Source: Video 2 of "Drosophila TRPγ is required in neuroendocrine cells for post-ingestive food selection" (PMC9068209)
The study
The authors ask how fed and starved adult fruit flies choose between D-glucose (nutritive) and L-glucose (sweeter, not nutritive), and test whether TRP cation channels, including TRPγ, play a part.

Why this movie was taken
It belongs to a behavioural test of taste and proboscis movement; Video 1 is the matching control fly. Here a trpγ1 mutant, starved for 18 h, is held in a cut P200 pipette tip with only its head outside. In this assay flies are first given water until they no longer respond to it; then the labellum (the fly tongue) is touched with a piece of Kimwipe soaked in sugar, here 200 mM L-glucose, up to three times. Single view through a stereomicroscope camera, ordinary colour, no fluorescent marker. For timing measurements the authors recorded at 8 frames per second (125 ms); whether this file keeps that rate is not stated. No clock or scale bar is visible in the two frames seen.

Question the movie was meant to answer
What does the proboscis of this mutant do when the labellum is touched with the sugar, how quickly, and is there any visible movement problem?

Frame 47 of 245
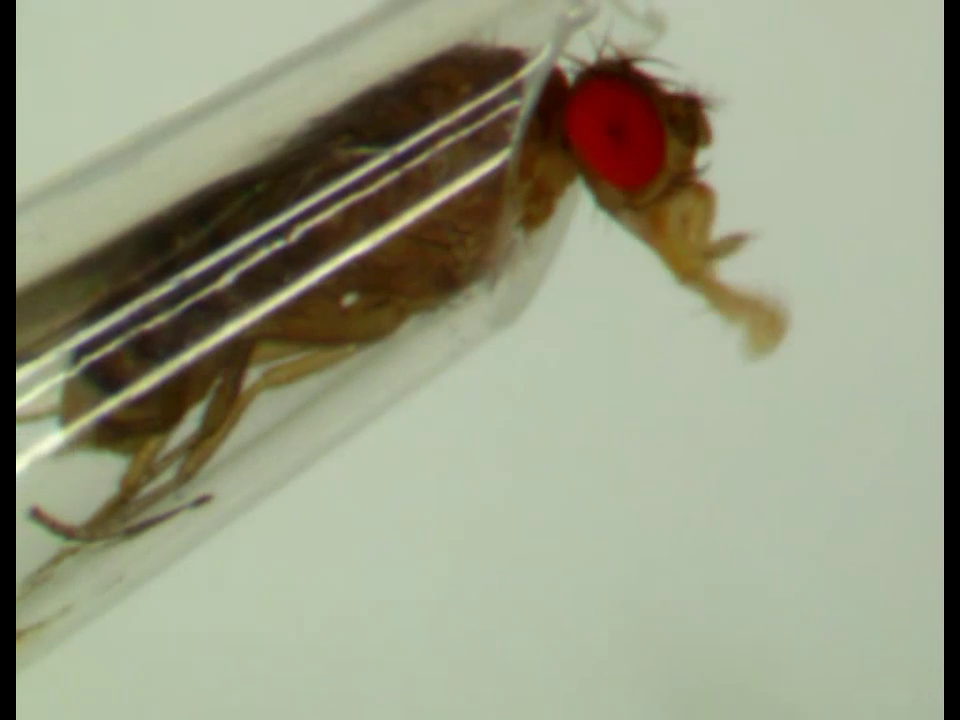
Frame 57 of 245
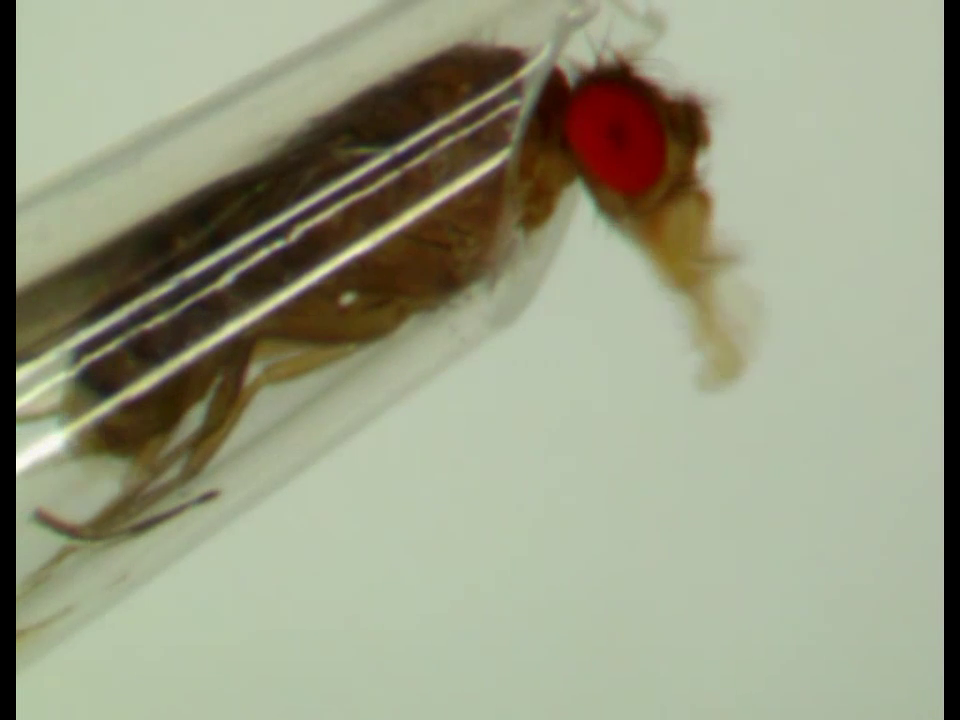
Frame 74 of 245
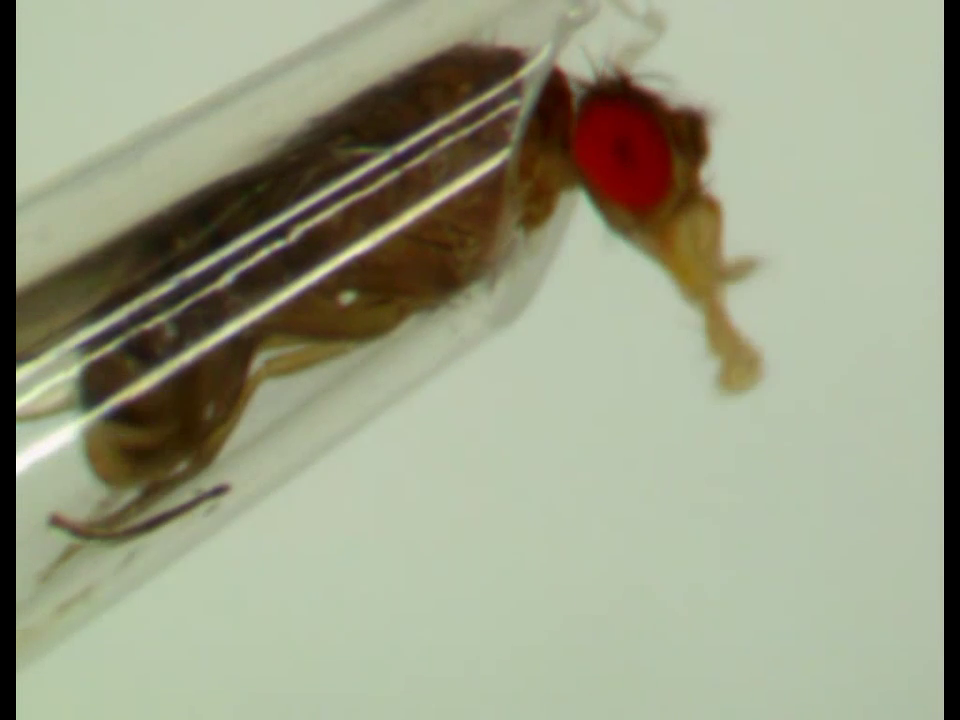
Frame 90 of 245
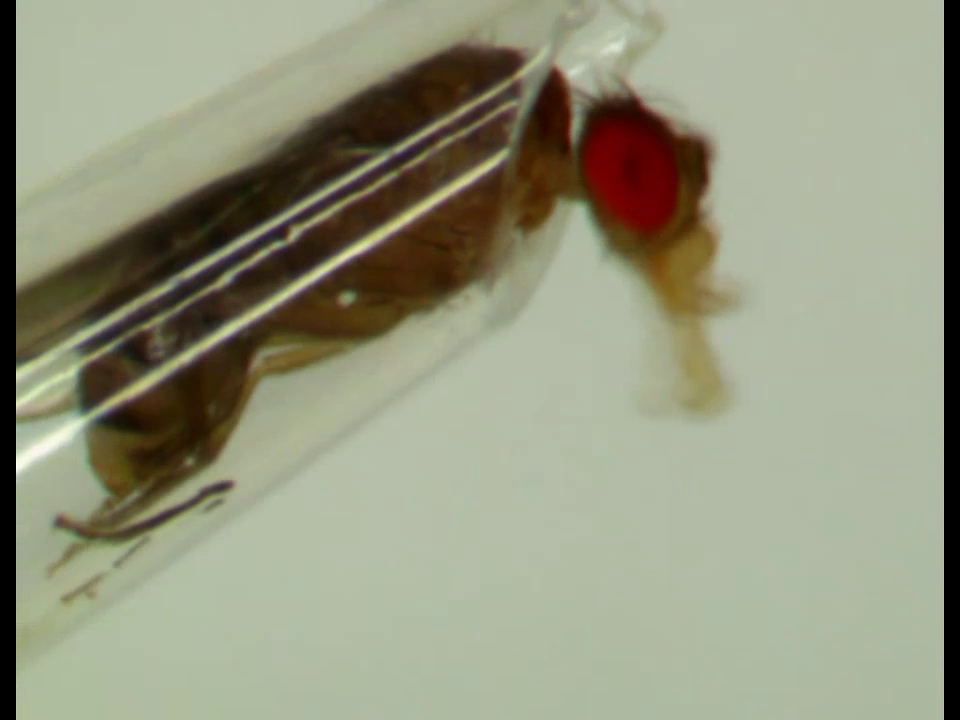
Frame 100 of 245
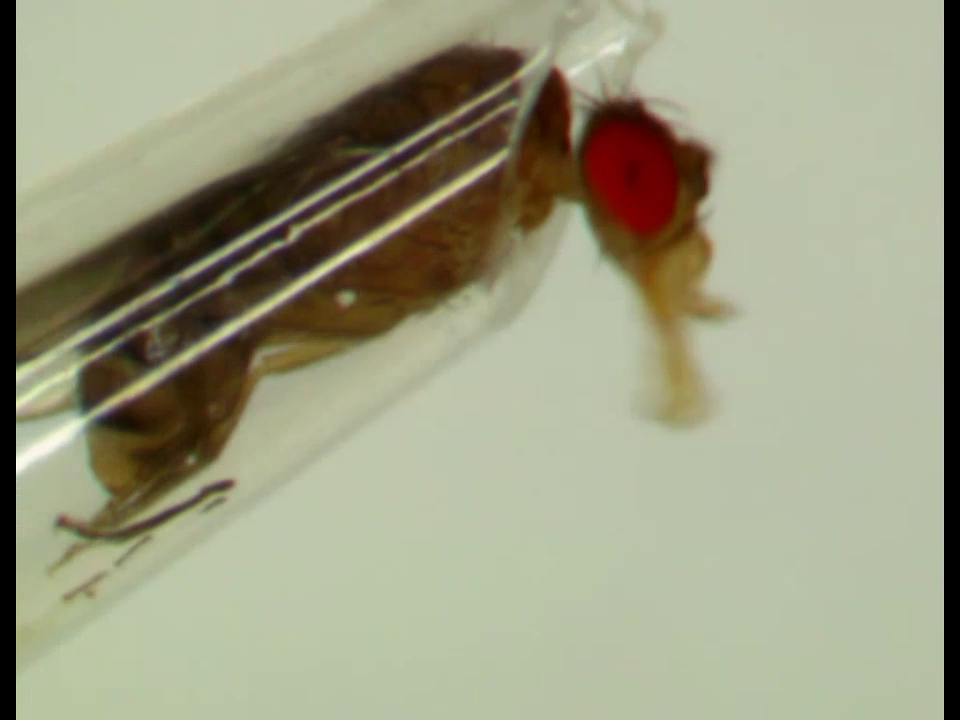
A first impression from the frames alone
The sweeps sum to one ordered front-to-back scan that ends in retraction from its rearmost position. Seen: the labellum is furthest forward at full extension (47). It then works backward under the head through 57, 90, 100, 112 and 121, with only small forward returns at about 71-74 and 143-157. It goes back again at 167, 177 and 186, and is furthest back at 196-212. Only then does the haustellum swing forward while shortening (218), and the proboscis is folded by 226. The notes treated each swing separately as local search; taken together they look like a directed raster. Inference: the motor programme could have a drifting set point, with retraction released at the rear limit by joint or contact proprioceptors, or a decaying extensor drive could let the haustellum flex progressively. The second idea needs no search at all. The proprioceptive idea is relevant because TRPγ has been linked to leg proprioception, but one fly cannot connect them.

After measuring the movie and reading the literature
Fly's tongue drifts backward before folding away
In both flies filmed, the mouthpart extended after a sugar touch drifted backward overall, but only one of the two pulled it in straight from its rearmost position, so two films do not show an ordered search or a rear-limit trigger.

The tests that would settle this cannot be run here: high-speed tracking, many bouts, and flies with silenced joint sensors. What follows rests on one mutant and one control.

A starved trpγ mutant is touched with L-glucose, extends its proboscis and keeps it out after the wick has gone. The first reader saw the swings add up to one ordered scan from front to back, ending in retraction from the rear.

Each picture in the file is repeated about ten times, so the extended phase is 16 exposures, many smeared by movement. Within that limit the overall direction is real. The haustellum, the lower segment, points 56 degrees forward at full reach and 42-48 degrees backward before retraction. Corrected for the head, which drops and rotates, it still travels about 81 degrees, and the extremes stay near the two ends when picking error is added. The control drifts backward too, so drift is 2 of 2 flies and not special to the mutant. Neither trend is strong: random walks match the mutant's head-corrected trend in 25% of runs and the control's in 18%.

The order in between is absent. The mutant's lower segment falls sharply at the first step, settles by frame 90, and hangs at 0-6 degrees to the head for eight exposures; the tip's drift there comes mostly from the upper segment and head. From 176 it folds quickly under the head, is held for two exposures, and is withdrawn. A drop, a pause and a fold is a poor match to a raster.

Retraction from the rearmost posture is 1 of 2. The control reaches its rearmost posture, swings forward again in 98% of error draws, and retracts later; its last posture is rearmost in only 15%. That argues against a shared rear-limit trigger, although each fly could have its own.

The simplest account is that drive to the extensors declines and the proboscis relaxes before withdrawal. The mutant's late fold may be an early part of retraction: activating the main retractor motor neuron both withdraws the upper segment and flexes the lower one. But the control shows no such fold, and its forward return does not fit a steady decline, so undirected waggling about a relaxing posture remains a serious rival. The extension sequence is described as centrally programmed, with sensory feedback not ruled out.

The source paper reports response rates and time to extension only. The searches found no map of the path after a brief touch. The nearest paper, PMC7316511, covers the joints and muscles, which leaves only a small description as new. The TRPγ link is untested.

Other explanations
1. Directed front-to-back raster: graded order in 0 of 2 flies. For: rho -0.83 to -0.92, extremes at the two ends in the mutant. Against: plateau, random-walk null, control's forward return. About 0.07.
2. Retraction released by joint or contact sensors at a rear limit: 1 of 2 flies retracts from the rear. Against: control passes its rearmost posture and retracts later from further forward; extension is described as centrally programmed, not a chain reflex, with feedback not ruled out. Limits may differ between flies, so not excluded. Needs silenced sensors. About 0.06.
3. Undirected local search about a slowly relaxing mean posture: fan blur of tens of degrees within single exposures and the control's forward return fit it; swing direction unresolved. About 0.25; overlaps the best explanation.
4. Head pitch or out-of-plane turn as sole cause: head and rostrum carry most of the labellum's middle drift, but about 81 deg of haustellum change remains after in-plane correction, and the control drifts with the head held. Out-of-plane turn not testable in one view. About 0.05.
5. trpγ effect on proprioception: one mutant, one control; control drifts too. Untested; below 0.02.

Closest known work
Nearest: PMC7316511 (opened, passages). Same: head, rostrum and haustellum move independently, haustellum angle differs with target position, mn1 activation retracts the rostrum and flexes the haustellum, muscle 3 proposed as flexor, role of sensory feedback left open. Differs: reaching to a target or under activation; no backward drift after a brief labellar touch in the passages read. Left as new: only a description of that drift in two flies.
PMC5315463 (opened, passages): stereotyped extension sequence and mn1 retraction, centrally programmed. No path between full extension and retraction found.
PMC9882754 (opened, passages): labellar mechanosensors guide probing on food; food present, no joint-angle trigger.
PMC3384023 (opened, passages): counts PERs and labellar movements; no direction.
PMC9708601 (not opened): trpγ mutant behaviour; no proboscis link seen.

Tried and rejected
Treating 171 frames as independent samples: rejected, 16 exposures. Colour-mask contours alone: blurred labellum clipped, so joints were picked by eye and checked with an automatic labellum angle, which reuses the picked joint and so is not fully independent. Head motion as sole cause: rejected after in-plane registration. Spearman p-values as evidence of order: rejected against random-walk nulls. Fixed rear-angle trigger across flies: control retracts from about +20 deg, mutant after -42 deg. Absolute timing: not attempted, no clock and unknown rate of distinct exposures.

